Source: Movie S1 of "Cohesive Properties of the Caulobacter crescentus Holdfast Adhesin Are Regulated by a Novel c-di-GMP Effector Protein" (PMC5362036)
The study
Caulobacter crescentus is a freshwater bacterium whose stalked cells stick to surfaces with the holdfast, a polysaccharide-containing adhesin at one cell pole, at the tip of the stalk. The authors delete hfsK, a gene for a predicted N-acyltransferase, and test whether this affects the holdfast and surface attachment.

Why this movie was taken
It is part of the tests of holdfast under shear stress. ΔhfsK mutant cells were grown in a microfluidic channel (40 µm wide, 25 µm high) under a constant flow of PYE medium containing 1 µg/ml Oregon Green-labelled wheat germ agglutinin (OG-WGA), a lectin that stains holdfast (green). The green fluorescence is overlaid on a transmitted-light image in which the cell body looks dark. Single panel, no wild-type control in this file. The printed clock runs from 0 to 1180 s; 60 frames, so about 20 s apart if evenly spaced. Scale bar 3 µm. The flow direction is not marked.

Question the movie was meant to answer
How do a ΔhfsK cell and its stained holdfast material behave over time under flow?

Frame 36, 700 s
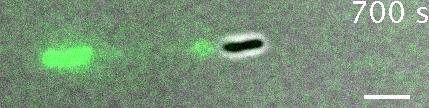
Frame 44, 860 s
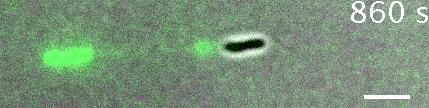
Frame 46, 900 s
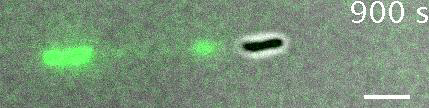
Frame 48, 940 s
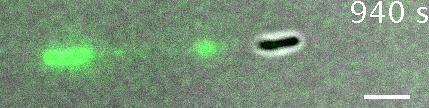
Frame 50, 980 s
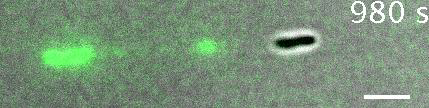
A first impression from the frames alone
The abandoned patch keeps brightening and its centre seems to shift toward the departed cell. Seen: the patch is faint and mottled at 700 s, when the pole has already left, and clearly brighter and better defined by 940-1180 s. By eye on the contact sheets, its centre moves roughly 0.2-0.3 µm toward the cell between 700 and 980 s, more than the older deposit moves over the same time. My notes called the patch fixed and recorded stronger brightening on the cell-facing flank. Inference: slow lectin binding explains brightening but should be roughly symmetric. A shift toward the cell suggests that polymer is still fed or pulled through an unseen strand, that polymer nearest the pole was youngest and least stained, or that the soft patch is being sheared.

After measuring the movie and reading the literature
Abandoned glue patch shifts after its cell
In one bacterium, a blob of its glue left on the surface shifted about a quarter of a micrometre in the direction the cell had gone, during one of the two slides that followed, perhaps because an unseen strand still joined them.

Without hfsK, Caulobacter makes a poorly cohesive holdfast glue and slips downstream under flow. The first reader noted that a patch the cell had just left keeps brightening and shifts toward the departed cell. Both are in the pixels, for one patch of one cell.

What is seen. The patch centre moves 0.26 µm relative to the old deposit and to a static dot. It is still while the cell is parked, moves 4.3 px while the cell slides 66 px, and is still again while the cell slides a further 37 px. It therefore moved in one of two slides. The upstream flank dims while the cell-facing flank brightens, and a rigid shift of 4.0 px with 12% gain describes the change. Raw green agrees. Brightness rises 26-31% while the dot stays flat; clipping hides where it ends.

What it means. Loss on the upstream side shows that stained material moved, so late staining or polymer added on one side cannot be the whole story. The cell creeps at tens of nm/s in a stream averaging about 2 mm/s, so something holds it. A strand from the patch would explain why patch and cell moved together in the first slide (step correlation p=0.009).

What speaks against it. I searched for that strand and found nothing above an empty strip, although the same measure clearly finds the trail between the deposits. The patch ignored the second slide. Drag should not rise when a parked cell starts to creep, so a yield or slip must be assumed. The old deposit's upstream edge also recedes slowly through the movie, so deformation or fading without a departing cell occurs here. A slip of the soft patch under flow alone remains a serious rival. The tether is an inference at about even odds; the cause of the brightening is untested, with slow lectin binding the simplest.

Repetition could not be tested: Movie S2 has no green signal, and Movie S3 is short and saturated, showing only recoil after rupture.

The source paper reports drifting, trails, filaments and recoil, with still images in Figs 2C and 5E. In what I read it does not report a deposit moving later. Soft holdfast and intermittent creep in streamers are known. What is left as new is a single measured shift: a new case of a known kind. Raw fluorescence of many slips, with lectin removed at departure, would decide it.

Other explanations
1. Shear or slip of the soft patch under the flow itself, no tether, about 25%. For: same direction; no strand found; still during the second slide; old deposit also deforms slowly at its upstream edge. Against: flow is constant, yet the move is one episode matching the first slide (p=0.009). A sudden yield by chance is not excluded.

2. Gain on the cell-facing side only (polymer fed along a strand, or young polymer staining late), about 10% as main cause. For: net +26-31%, cell-facing tail grows. Against: cannot lower the upstream flank. It may still supply the net gain.

3. Tilting or flattening of a gel blob as the pull angle changes, a variant of the best explanation: the unchanged foot at 180-188 px fits. Not separable in 2D.

4. Artefact, under 10%. Drift: references static. Halo: most of the move comes after the halo has cleared. Compression: G agrees. Clipping: cannot lower a flank. Bleaching: dot does not fade. Focus: may add to brightness, not to the shift.

Brightening alone: slow binding of lectin from the medium is the simplest cause; new polymer is not excluded. The cause is untested.

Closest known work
Nearest: PMC5362036 (source, opened): same movie; drifting, trails, filaments, dangling cells, elastic recoil. Left as new: a measured displacement of a deposited patch after the cell left it.

PMC8449245 (Hirschia baltica ΔhfsH, passages opened): thread-like, non-cohesive holdfast; attached holdfast washed away when flow restarts. Differs: other species and gene; no episodic shift in the passages read.

PMC3689610 (passages opened): fresh wild-type holdfast proposed to spread as a viscous fluid and cure; differs: no flow, no lateral shift.

PMC5801468 (passages opened): cured wild-type holdfast shows no measurable creep over 120 s; contrast.

PMC4997318 (passages opened): streamers in steady flow pause and resume creep; same kind of intermittent deformation, multicellular.

PMC6581867 (passages opened): pilus walking against flow; differs in direction and material.

PMC4256016, PMC3683016 (search abstracts only): yielding E. coli fimbrial tethers.

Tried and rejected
Stage drift, halo masking, chroma blocks, bleaching or rescaling, purely one-sided staining and steady creep were each tested and do not explain the shift. Strand between patch and cell: tested, not detected, with a positive control that is detected. Old deposit during the first slide as a second case: not usable; its core is saturated, the cell overlaps its right edge early, and its left edge drifts gradually through the whole movie without a step. Gaussian fits before frame 36 were not used because the cell overlies the patch. Movie S3: a ruptured holdfast recoils upstream, right edge 96→86 px within 2 s of frame 102, then 82-86; supports elasticity, not this event.

